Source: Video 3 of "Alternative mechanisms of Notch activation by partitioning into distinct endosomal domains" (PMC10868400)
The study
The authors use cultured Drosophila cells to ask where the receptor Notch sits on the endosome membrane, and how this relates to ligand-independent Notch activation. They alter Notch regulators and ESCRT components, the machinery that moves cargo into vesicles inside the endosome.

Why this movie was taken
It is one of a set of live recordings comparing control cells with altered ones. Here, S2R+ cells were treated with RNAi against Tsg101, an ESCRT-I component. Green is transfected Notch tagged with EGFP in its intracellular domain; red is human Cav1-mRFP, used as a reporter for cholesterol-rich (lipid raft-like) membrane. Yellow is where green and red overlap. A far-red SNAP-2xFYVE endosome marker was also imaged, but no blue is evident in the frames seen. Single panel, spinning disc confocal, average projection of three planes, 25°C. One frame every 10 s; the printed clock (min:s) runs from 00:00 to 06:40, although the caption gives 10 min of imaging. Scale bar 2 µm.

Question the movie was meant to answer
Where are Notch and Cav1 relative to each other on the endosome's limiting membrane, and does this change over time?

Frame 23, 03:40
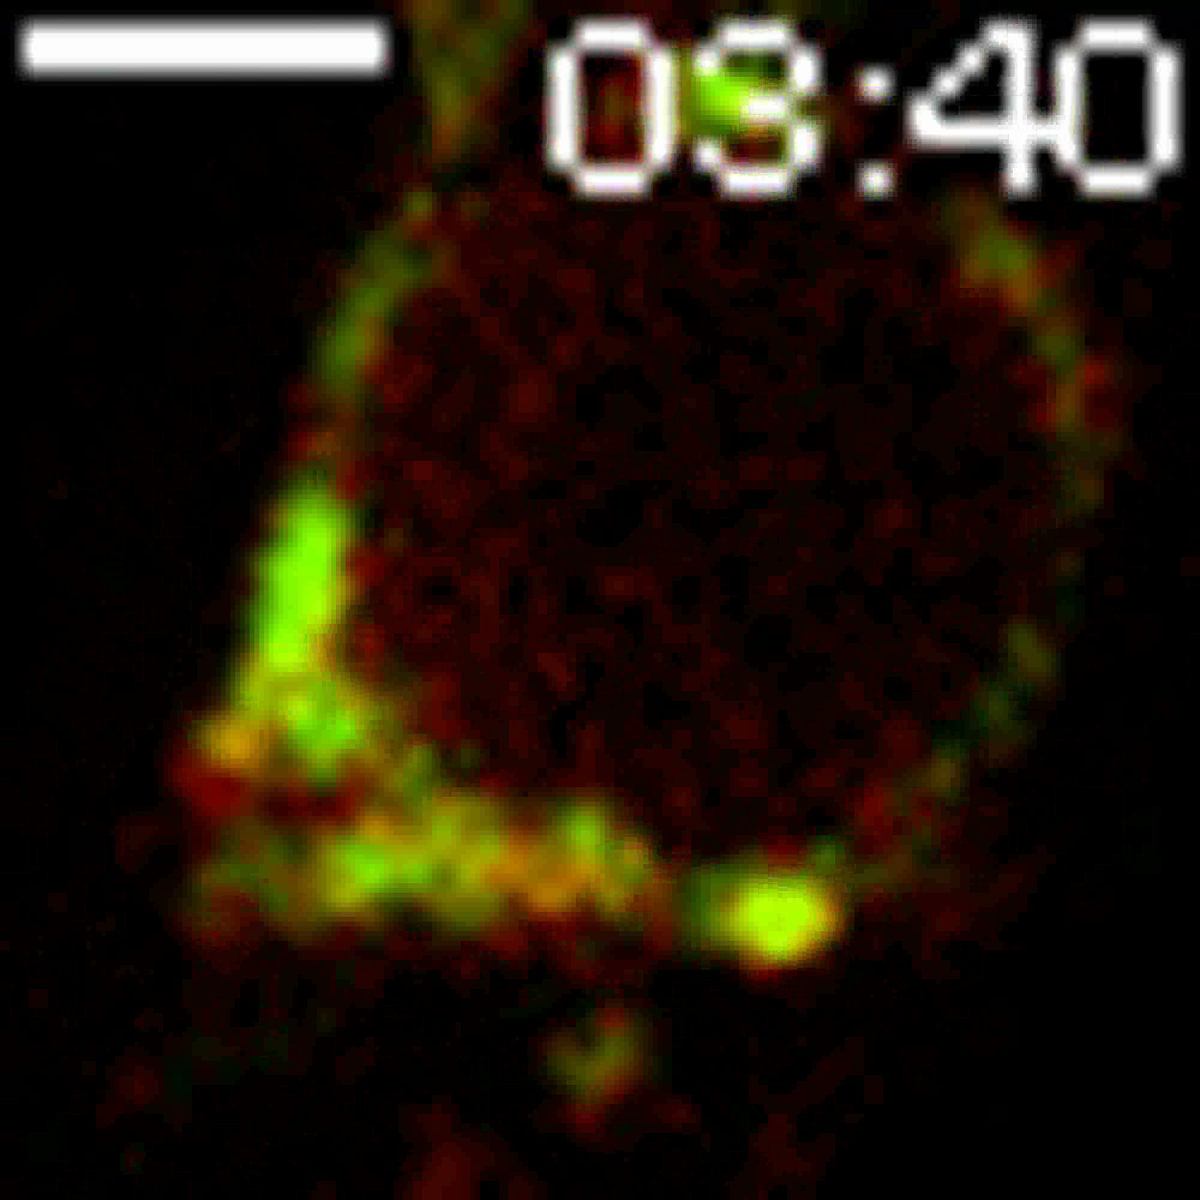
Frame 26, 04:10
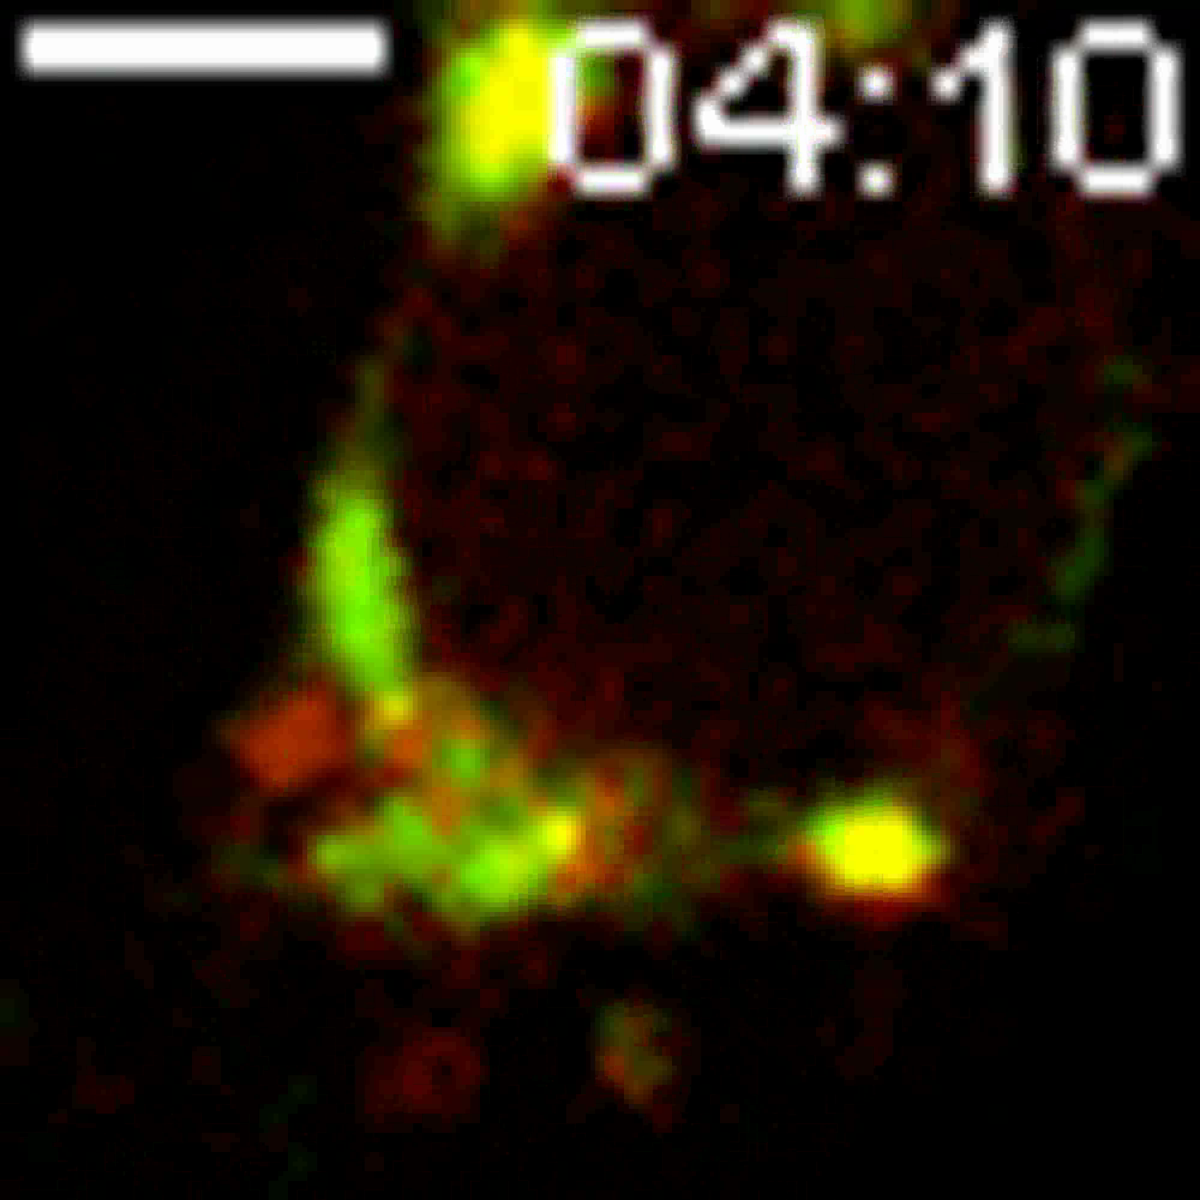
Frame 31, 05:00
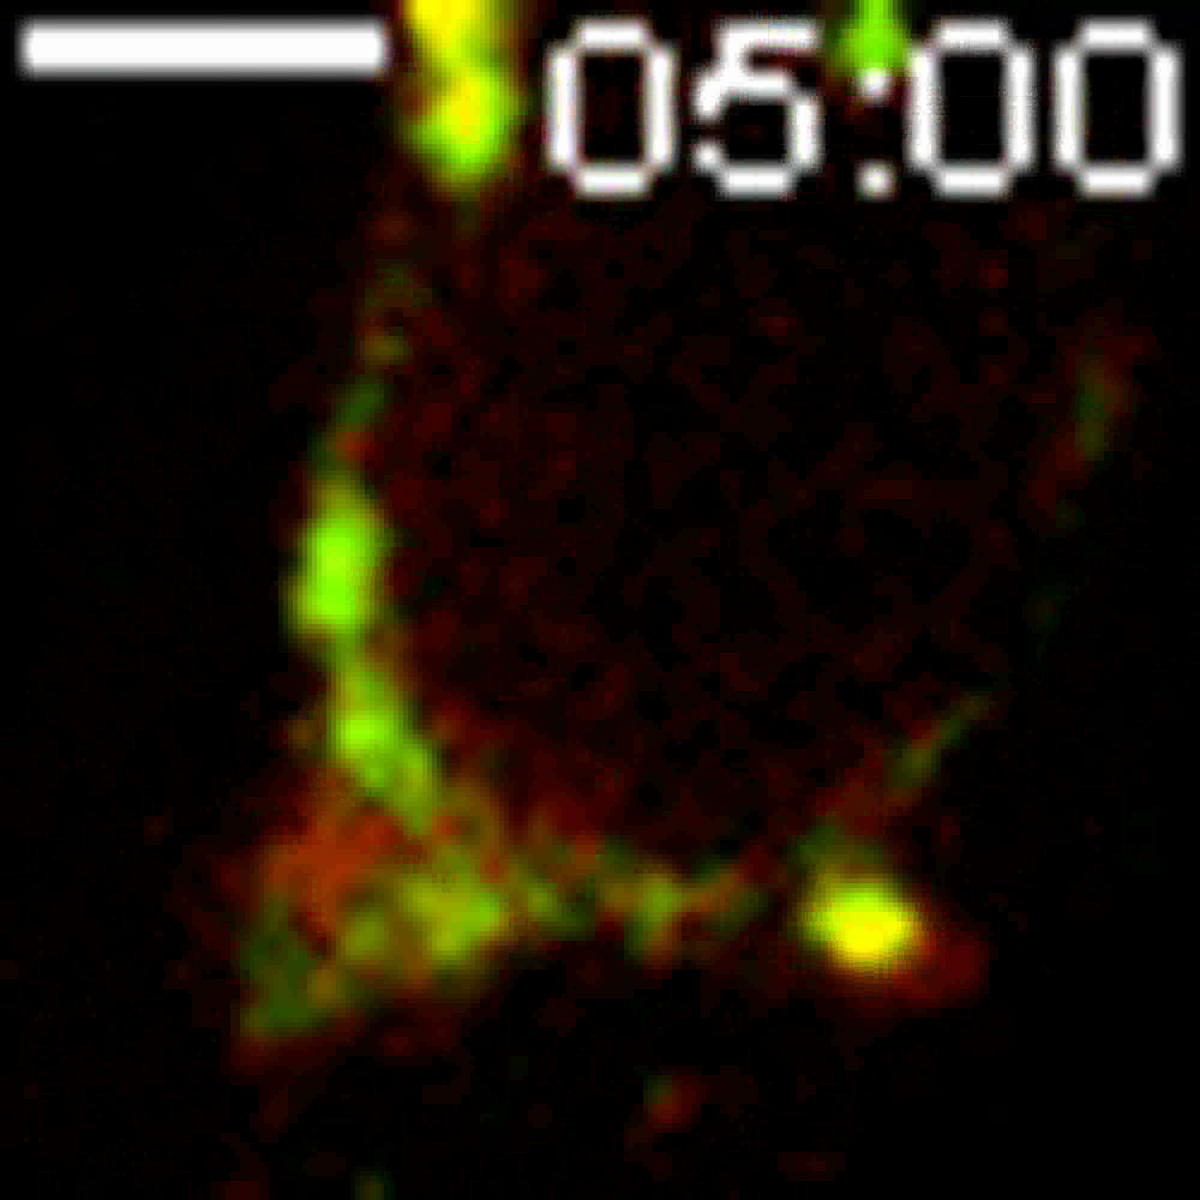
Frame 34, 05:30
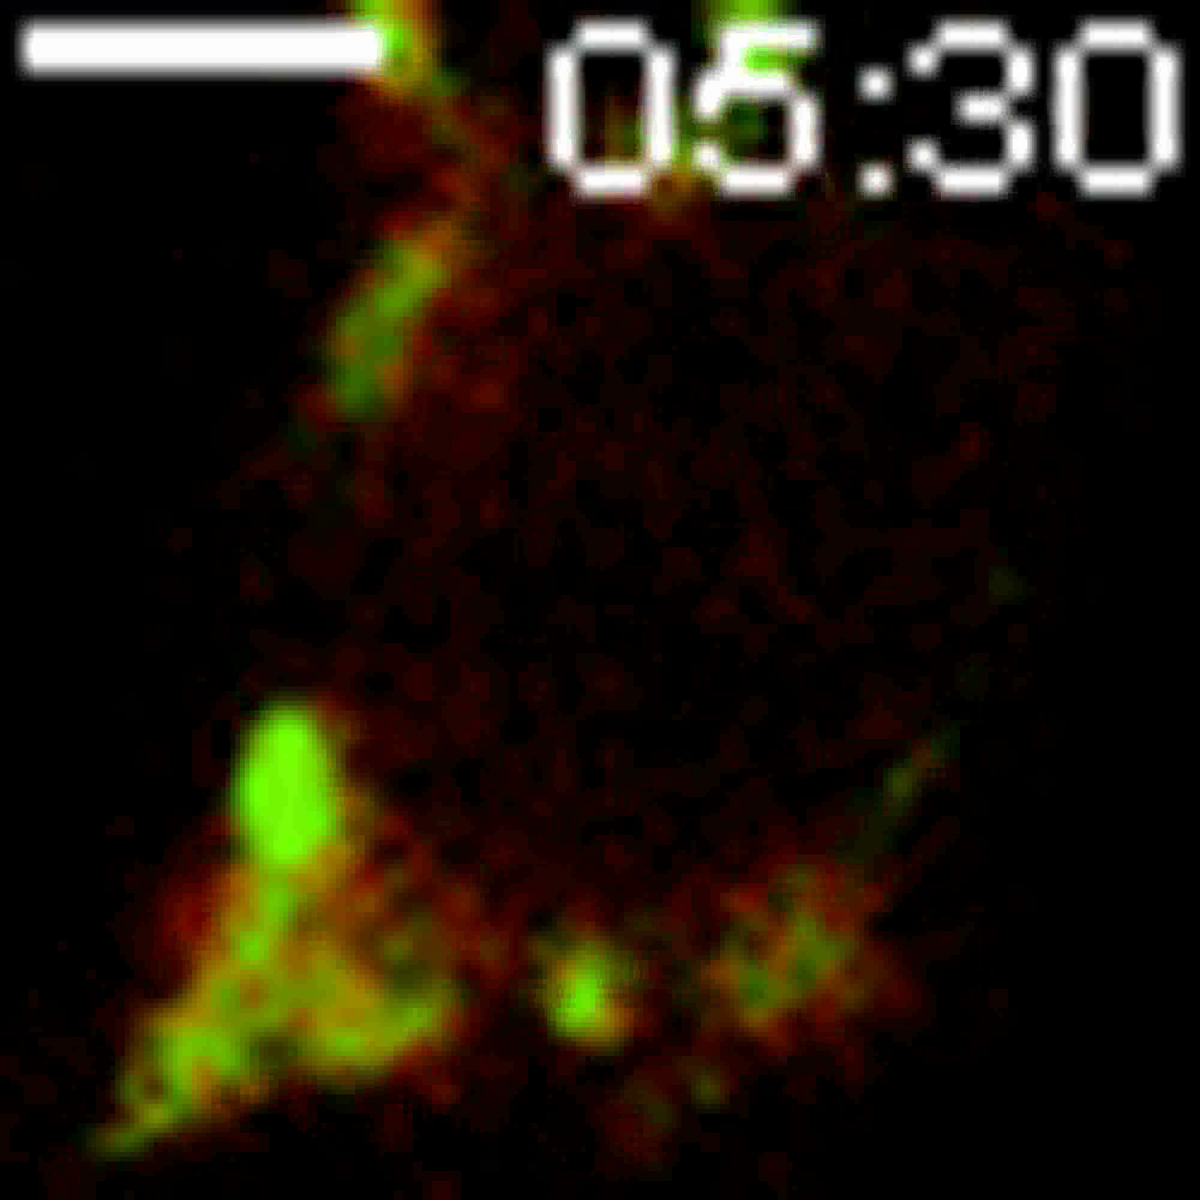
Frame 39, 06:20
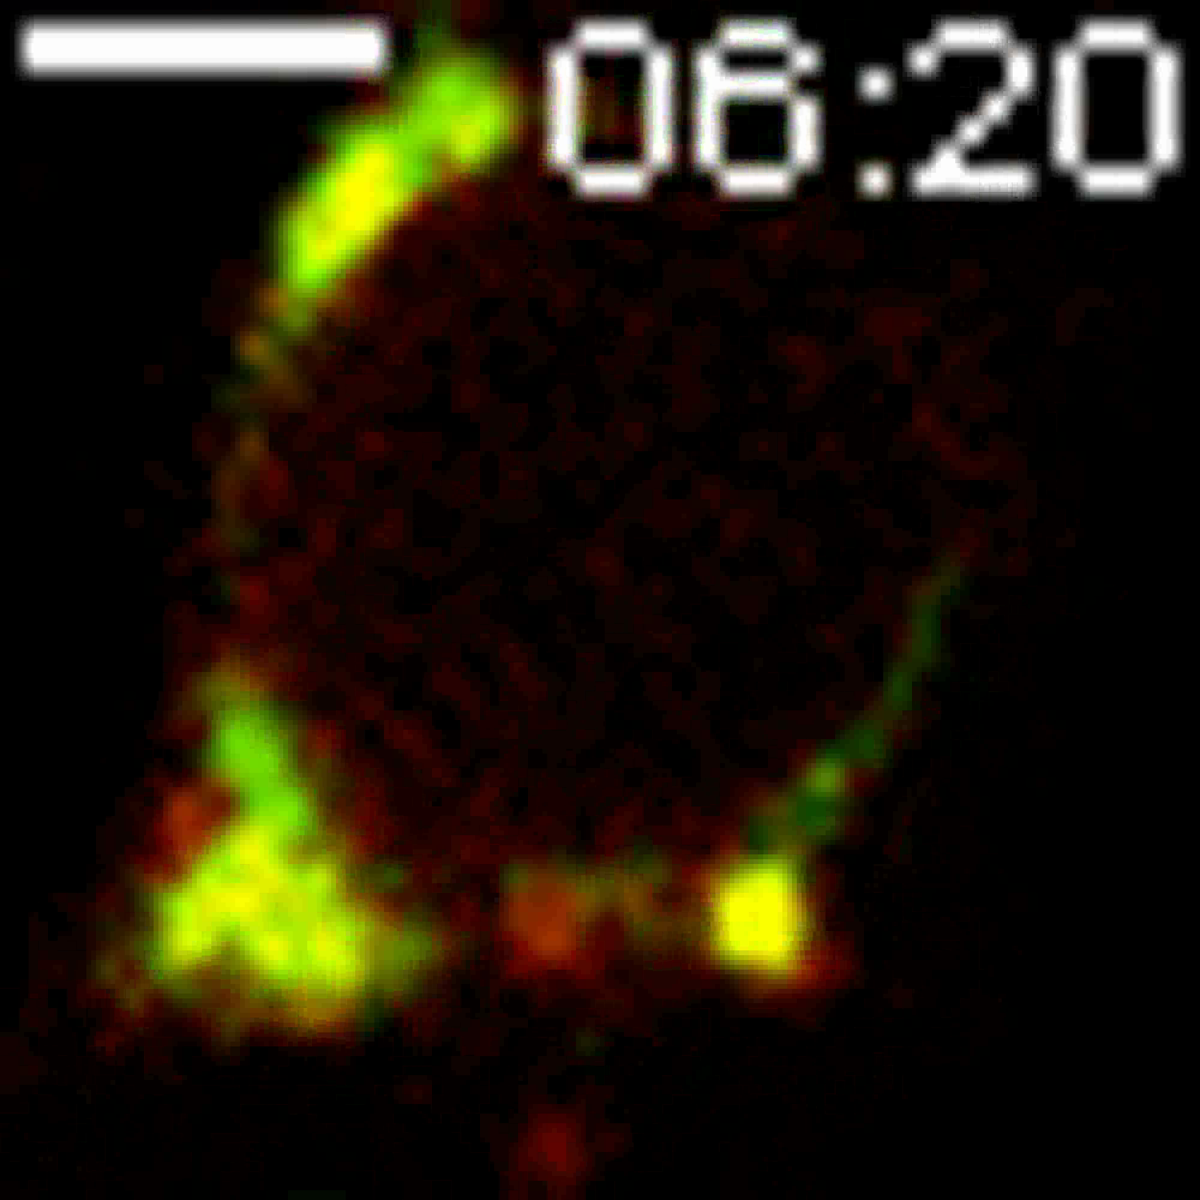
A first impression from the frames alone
Notch/Cav1 membrane gathers at the two ends of a flattened base, as if at the edges of a hidden contact zone. The notes treat the corner cluster and the compact focus as separate domains. Seen in frames: from about 03:20 they sit at opposite ends of the same flattened base. The base between them is mostly dimmer, with only small spots, and both move with the endosome while other rim domains come and go. A mixed spot occupies roughly the same far-end region at 01:50-02:10 and 02:40-03:00, and a Cav1-rich patch lies there at 00:40-01:00, so the site may be older than the focus. Established knowledge: docked yeast vacuoles concentrate tethering and fusion proteins in a ring at the edge of their flattened contact (the vertex), which looks like two bright points in a section. Inference: the endosome may press on an unlabelled neighbour, and its contact edge may trap Notch and Cav1. Contact geometry, rather than raft composition alone, could then decide which Notch domains last. Against this, no neighbouring membrane is visible below the base, and the two sites differ in composition.

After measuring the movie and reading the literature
Two receptor patches sit at a flattened side
On one swollen endosome, patches of the receptor Notch and the raft marker Cav1 lie at the two ends of a side that flattened about three minutes into the movie; one patch was there long before, the other became bright as the side flattened, and no neighbouring organelle that could explain this is visible.

The decisive tests cannot be run: there is no later FYVE frame, no z stack, no marker for a neighbouring organelle and no second Tsg101-RNAi movie. What follows rests on one endosome and one shape change.

The geometry is real. The lumen-side edge of the base is round in 5 of 5 windows before frame 19 and flat or slightly concave in 6 of 8 from frame 19 on. The two exceptions, at frames 30-35, count against a steady flat contact, though a bright spot in mid-base may distort one. With a fixed-angle reference only 5 of 8 late windows read flat. Notch and Cav1 are brighter at both ends than between them, but the middle is still about four times brighter than the free right rim.

The two ends have different histories. The corner patch is present in 19 of the first 20 frames, so flattening did not create it. The far focus is fixed from frame 21 to 41 and brightens against bleaching. Mixed spots lie in its neighbourhood at frames 16-20, but a backtrack could not join them to it. It becomes bright just as the side flattens. That timing fits the reader's idea, and equally fits a small endosome docking, or pulling at a patch. The two ends neither move nor brighten together closely (displacement correlations 0.27 and -0.19, intensity 0.24), which gives no support to a single ring.

In the other movies, 0 of 4 show the pattern, all under other treatments. In V5, where a neighbour is visible, a Cav1 spot beside it lasts, and so does a domain on the lower rim. Contact edges therefore have no clear advantage in one endosome.

The plainest account is the paper's: lasting, shared Notch/Cav1 domains, on an endosome that changed shape for an unknown reason. Fixed tsg101-RNAi endosomes in Fig. S3B also look angular. Fig. 7A shows the focus unmarked, and neither the Fig. 1 series nor the Fig. 10 model proposes a flattened contact or edge enrichment. The nearest known geometry that I opened is the sterol-rich vertex of docked yeast vacuoles. What remains new is a placement in one cell. Its cause is untested, and a stack with a general membrane dye would separate contact, docking and pulling.

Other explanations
1. Edge of a hidden contact gathers the patches (reader's reading), about 12%. For: ends brighter than the base; round in 5 of 5 early windows and flat in 6 of 8 late ones; focus brightens as the base flattens; the focus dims (frames 32-34) near the two windows that read round (30-35); yeast vertices are rich in ergosterol. Against: the corner is older than the flat base; base centre is about four times brighter than the free right rim; ends do not move or brighten together; a third domain lasts elsewhere; no partner seen, only small labelled puncta below; V5 does not favour contact edges.
2. Far focus is a separate small endosome docked outside, about 21%. For: compact, brightens abruptly, peak radius 35-39 px against a fitted lumen circle of 26-28 px, and its origin by sliding along the rim is not established. Against: a thin rim joins it tangentially in late frames. Blur cannot settle it.
3. Focus or projection effect (average of three planes, z drift), about 12%. For: the right rim fades, base curvature is unstable at frames 30-35, and the focus dims at 32-34. Against: flattening appears between adjacent windows and the focus brightens despite bleaching.

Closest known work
PMC10868400 (opened; source): same movie, lasting co-moving Notch/Cav1 domains. Left as new: only that, in this one endosome, two such domains lie at the ends of a side that flattens.
PMC7349313 (passages opened; review): docked yeast vacuoles have a flattened boundary with a vertex ring rich in ergosterol, Ypt7 and HOPS, suggested to be raft-like. Same geometry and sterol link; differs in organism, visible docked partner and cargo.
PMC4752818 (not opened; search entry): dynein clusters in lipid microdomains on phagosomes; a precedent for pulling only.
PMC12324414 (not opened; search entry): a phosphoinositide enriched at vacuole vertices.
My searches returned no report of Notch or caveolin at endosome contact edges; that is a limited search.

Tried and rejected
Claim that BOTH patches predate the flat side and that the focus slid along the rim from 45 to 72 deg: withdrawn; the backtrack did not support it, and only the corner passes. Ridge sagitta as sole proof of flattening: replaced by lumen-edge curvature with early-frame and synthetic controls. Angular cross-correlation to separate turning from sliding: too noisy. Search for a dark void below the base: background near zero, so no test. Tracking the punctum below the base: the detector jumped to the corner, not used. Calling the V5 comparison domain 'opposite, free' was too strong: it lies at the lower rim and labelled puncta pass near it. Tests that could not be run: later FYVE channel, z stack, partner-organelle marker, second Tsg101-RNAi movie.

